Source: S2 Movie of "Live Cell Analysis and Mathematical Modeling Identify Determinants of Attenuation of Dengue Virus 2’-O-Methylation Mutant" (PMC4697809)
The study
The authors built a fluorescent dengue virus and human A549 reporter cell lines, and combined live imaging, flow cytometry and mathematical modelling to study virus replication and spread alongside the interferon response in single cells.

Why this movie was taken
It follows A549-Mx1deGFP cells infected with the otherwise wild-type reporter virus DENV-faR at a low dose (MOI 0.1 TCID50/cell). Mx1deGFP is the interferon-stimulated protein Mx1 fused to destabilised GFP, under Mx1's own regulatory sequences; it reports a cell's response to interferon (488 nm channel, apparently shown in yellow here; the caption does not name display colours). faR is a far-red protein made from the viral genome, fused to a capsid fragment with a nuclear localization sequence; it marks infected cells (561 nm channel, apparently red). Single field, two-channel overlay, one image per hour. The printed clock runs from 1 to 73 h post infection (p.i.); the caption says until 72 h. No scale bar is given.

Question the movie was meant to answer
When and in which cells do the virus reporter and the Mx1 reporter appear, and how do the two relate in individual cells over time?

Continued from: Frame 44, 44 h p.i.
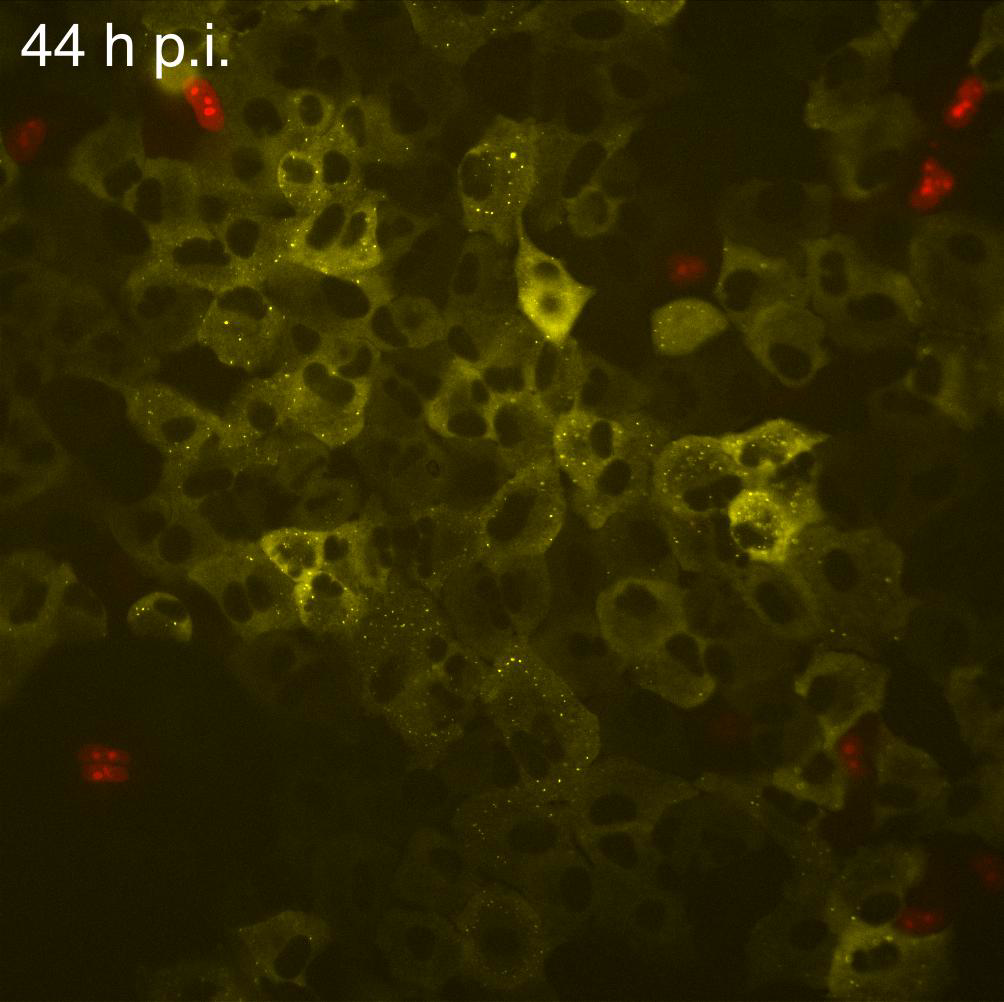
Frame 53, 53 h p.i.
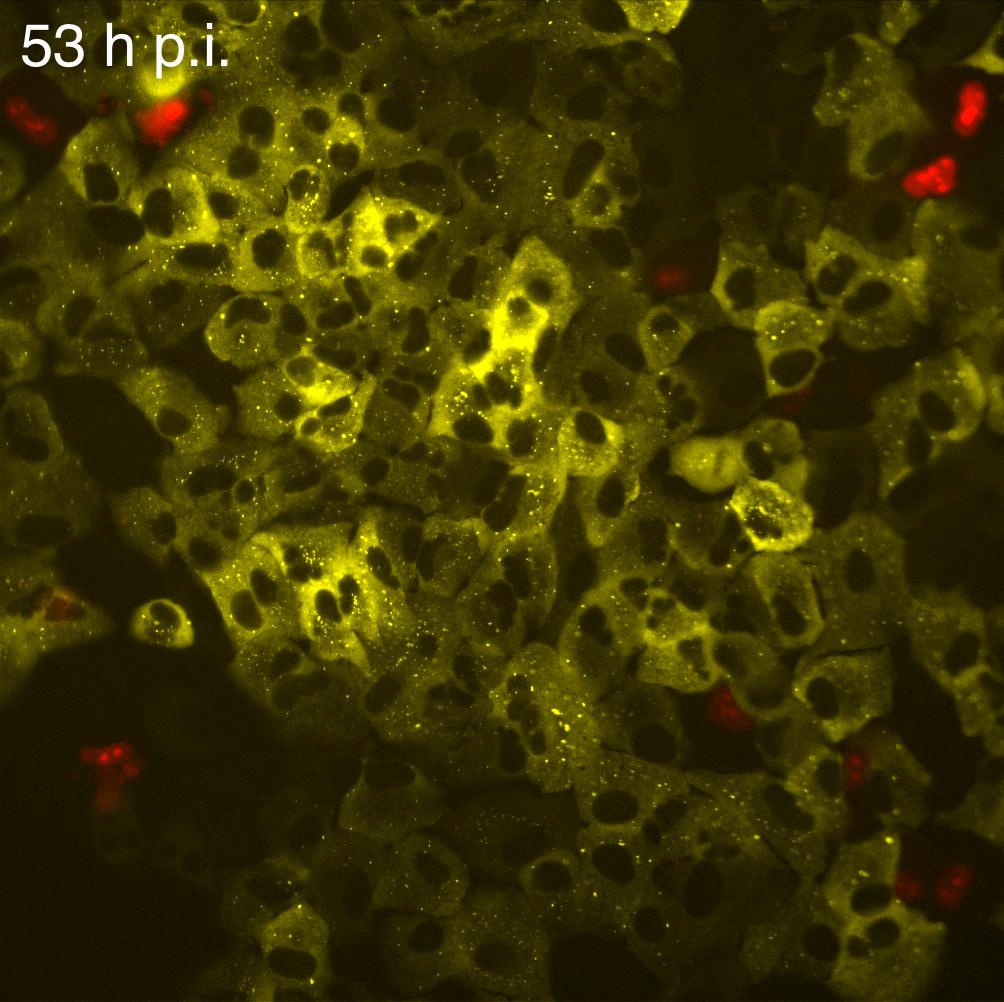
Interferon signalling is now holding most of the sheet in a responding state while virus gains only a few visible hosts and begins to lose some. Mx1deGFP climbs steadily in most cells, which with a destabilised reporter means synthesis still outpaces decay. Neighbours differ widely in level, probably reflecting when and how strongly each began signalling, and the puncta become denser and larger in many bright cells.

The response does not stop division: the rounded Mx1-positive cell at 44 h is two round daughters by 45 h. Other responders show a dark central bar at 46-47 h, probably aligned chromosomes excluding Mx1, and one of these is two cells an hour later.

The established faR cells stay Mx1-dark while their neighbours brighten, so their silence is not simply lack of interferon nearby. Infected cells then probably start to die. At the first infected site two faR nuclei touch; one condenses at 52 h and breaks up by 53 h while the other keeps its form. Another infected cell draws in its cytoplasm between 52 and 53 h, leaving an irregular nucleus with faR fragments beside it. A fainter faR nucleus, visible from about 46 h in an Mx1-dark cell between responders, shrinks at 52 h, and by 53 h its faR overlies a neighbouring Mx1-positive cell. That overlap is more likely a dying host's remains on or inside its neighbour than infection of a responding cell.

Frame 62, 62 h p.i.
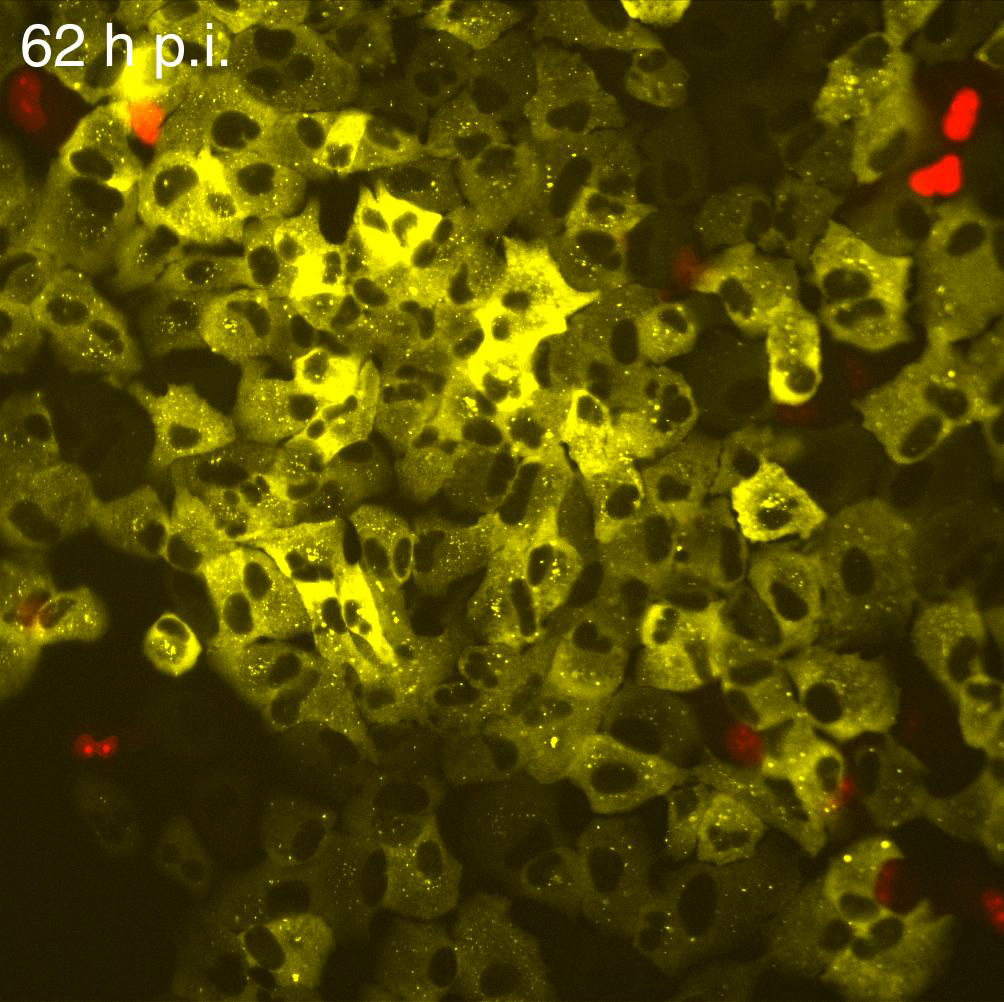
The interferon response nears a plateau while visible infection stops expanding and loses hosts. Relative to cell-free background, Mx1deGFP in typical responders rises until about 57-58 h and then nearly levels, so synthesis and loss of this short-lived reporter are coming into balance; the brightest clusters climb somewhat longer, until display saturation hides further change. The added brightness at 62 h is field-wide, including the cell-free area, so it is not a new surge of induction. Weak responders persist, probably because cells differ in receptor signalling or feedback. In several cells fine puncta give way to fewer, larger ones, consistent with Mx1 assemblies merging.

Virus gains only faint new faR nuclei, in Mx1-dark cells. Interferon-induced defences probably limit second-round infection, although reporter lag, or loss of the reporter from viral genomes, could hide some spread. The paired bright faR nuclei remain Mx1-dark, so their hosts can survive long with signalling apparently blocked.

Another infected cell probably dies: its nucleus blurs at 54 h and sheds faR fragments among responding neighbours by 56 h. At the first site one of the two touching nuclei is gone by 54 h; its partner persists as a two-lobed body. The collapsed nucleus of the other dying host stays compact. The faR over the Mx1-positive neighbour breaks into pieces that indent that cell's nuclear region, which supports remains of a dead host, perhaps engulfed as airway epithelial cells can do [PMC7448217].

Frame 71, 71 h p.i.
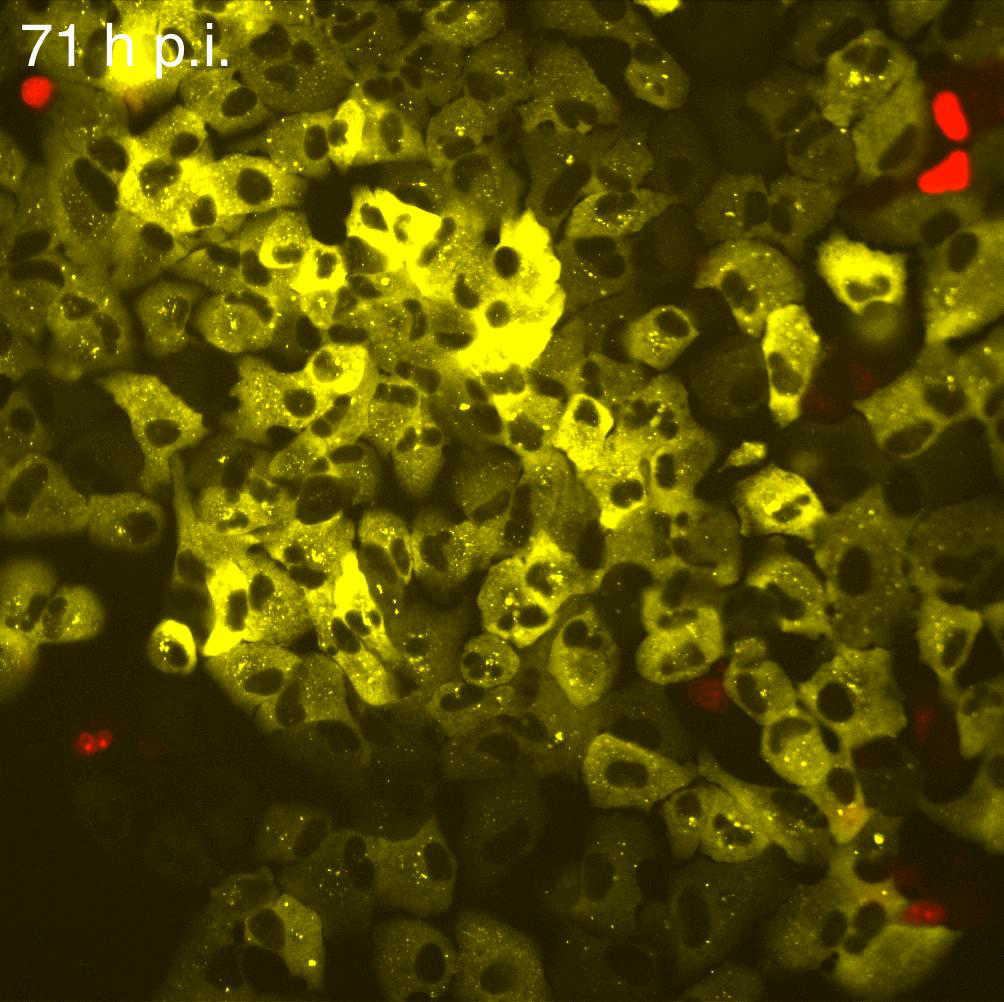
The interferon response holds its plateau while visible infection loses more cells than it gains. Most cells still have strong Mx1deGFP at 71 h, so synthesis must continue; the whole field dims at 67-68 h and then recovers, background included, so that is not a change in signalling. Within it some central groups dim while others stay saturated, suggesting that induction and decay roughly balance. One cell brightens as it contracts after about 65 h, which may concentrate existing Mx1 rather than signal new induction.

More infected hosts appear to be dying, and strong faR bodies fall to about half. One faR nucleus in a Mx1-dark cell contracts at 63 h, fragments by 65 h and becomes a small, brighter ball by 66-67 h, a sequence typical of apoptosis. Another infected host's compact faR, beneath a bright Mx1-positive cell, largely vanishes between 67 and 68 h, too abruptly for protein turnover, suggesting rupture or detachment; a third, whose nucleus had shed fragments, loses its main body between 62 and 63 h. An elongated faR nucleus between responders splits at 63-64 h, and one part then overlies an Mx1-positive cell. The faR pieces already lying over a responder beside the gap fade by 66 h while that cell persists. Such overlaps fit neighbours covering or clearing dead infected cells better than restrained infection in responders.

The bright infected pair survives, still Mx1-dark. A few faint faR signals persist or emerge without strengthening greatly, consistent with restricted spread.

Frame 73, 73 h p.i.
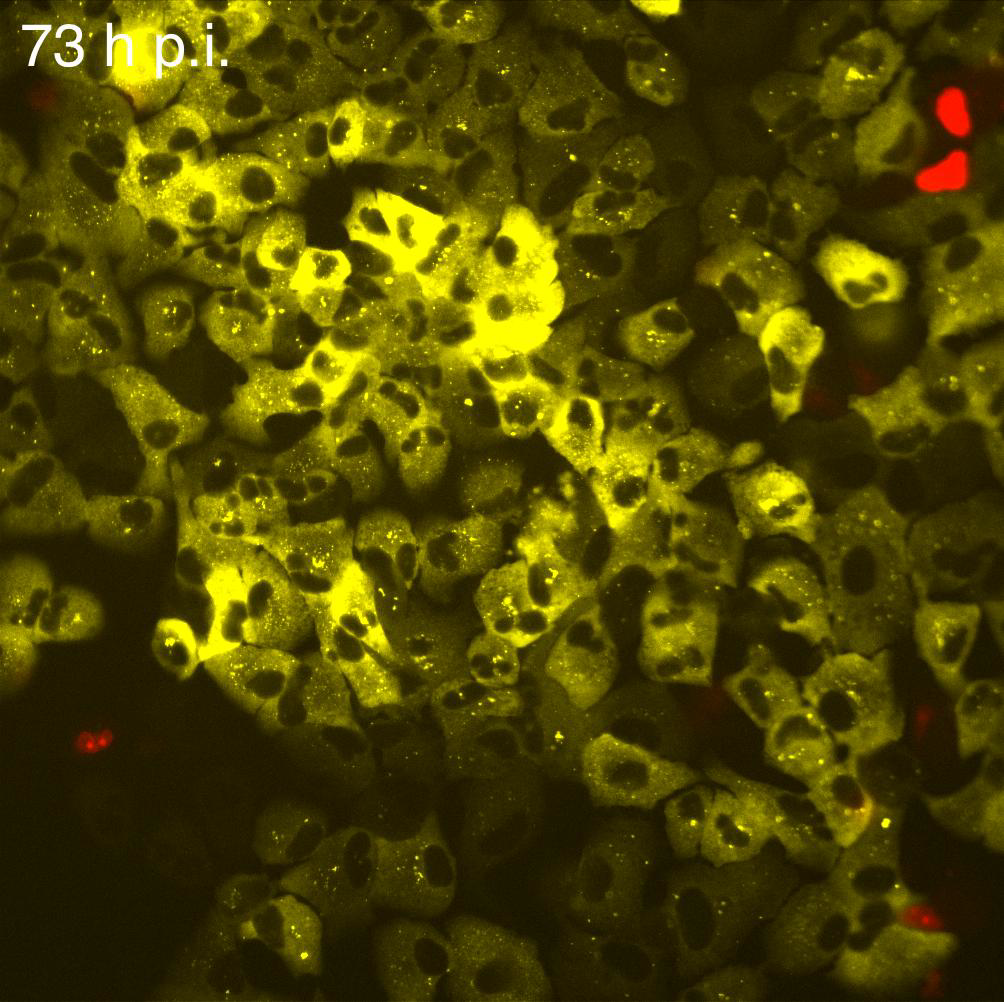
The culture ends with the interferon response sustained and infected cells still being lost. Most cells keep strong Mx1deGFP to 73 h, so synthesis of the short-lived reporter continues near its plateau. A compact faR ball, probably the pyknotic nucleus noted earlier, dims sharply between 71 and 72 h and leaves only a faint remnant. This is too abrupt for ordinary turnover and suggests rupture or lifting out of focus. Another faR signal beside Mx1-positive cells also fades sharply by 73 h.

Death may not be confined to visibly infected cells: between 72 and 73 h an Mx1-positive cell in the central sheet draws in and sheds rounded blebs as a gap opens beside it, probably apoptosis. It shows no evident faR, so interferon, crowding or undetected infection could contribute.

The bright infected pair remains Mx1-dark. A trace of faR still overlaps an Mx1-positive cell, but it lies where part of a neighbouring faR nucleus came to rest after splitting at 63-64 h, so it is weak evidence for a double-positive. Overall, the reporters remain largely mutually exclusive, consistent with virus-blocked signalling in hosts and protection of responding neighbours, though the movie alone proves neither.

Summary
Dengue replicates inside A549 cells. From other work, infected cells sense viral RNA and secrete interferon, which switches on genes such as Mx1 through JAK-STAT signalling. Here both reporters stayed silent for about a day, as expected with few founders and slow viral protein build-up. A first trace of faR appeared in one place at 24 h, became clear nuclear signal by 26-28 h, and two further sites followed by 30 h. Mx1deGFP appeared faintly in a few touching cells at 31 h, then in many by 44 h, no sooner near infected cells than far away, consistent with a diffusing signal. Because the GFP is destabilised, its climb to about 58 h and plateau to 73 h imply continuing synthesis; jumps at 62 and 67 h are field-wide imaging changes. Responding cells apparently still divided between 36 and 47 h. A few faR-positive cells were added, but infection never swept the sheet, probably because interferon protected bystanders. From 52 h infected nuclei condensed, fragmented or vanished one after another, probably through death, while one bright pair persisted, Mx1-dark.

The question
The movie answers this partly. Timing in this field is clear: faR precedes Mx1deGFP by about 5-7 h (24-26 versus 31 h), in different cells, and Mx1 then spreads to most of the sheet (35, 44 and 53 h). In individual cells the reporters are largely mutually exclusive: strongly faR-positive nuclei sit in Mx1-dark cells beside bright neighbours, most clearly at 53 and 73 h. The faR signals that overlap Mx1-positive cells can mostly be followed back to Mx1-dark hosts that condensed or broke up (52-53 and 63-64 h), so they are probably remains lying on or inside neighbours; no convincing double-positive was found. The movie does not show who makes interferon, or whether viral antagonism, such as STAT2 degradation [PMC3610674], host shutoff or protection causes the exclusion. One field without controls gives no frequencies, and early undetected infection stays hidden.

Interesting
1. Mx1 puncta appear in first responders at 37-38 h, multiply from 39 h and become fewer and larger in several cells by 62 h. They are probably merging Mx1 assemblies, since untagged interferon-induced MxA also condenses in A549 cells [PMC9655878], but the GFP tag could still drive some aggregation. I am confident of the puncta, less of merging. Test with fast imaging, untagged Mx1 staining and interferon without virus.

2. faR from dying hosts comes to lie over Mx1-positive neighbours at 53-64 h and from 64 h, then fades while the neighbours survive. Neighbours may engulf the remains, as airway epithelial cells can [PMC7448217], or simply spread over them. The overlap is clear, engulfment a guess. Z-stacks with a membrane dye and an acid-sensitive marker in the infected cells would separate these, and would also guard against miscounting such cells as double-positive.

3. Infected cells meet different fates: the bright pair keeps strong faR from 35 to 73 h, while others fragment or vanish, even one of two touching nuclei at 52-54 h. Viral load, infection age or variation in death signalling could explain this. The difference is clear, its cause unknown. Track many cells with a caspase reporter and a membrane-integrity dye, with and without caspase inhibition or interferon-receptor blockade.

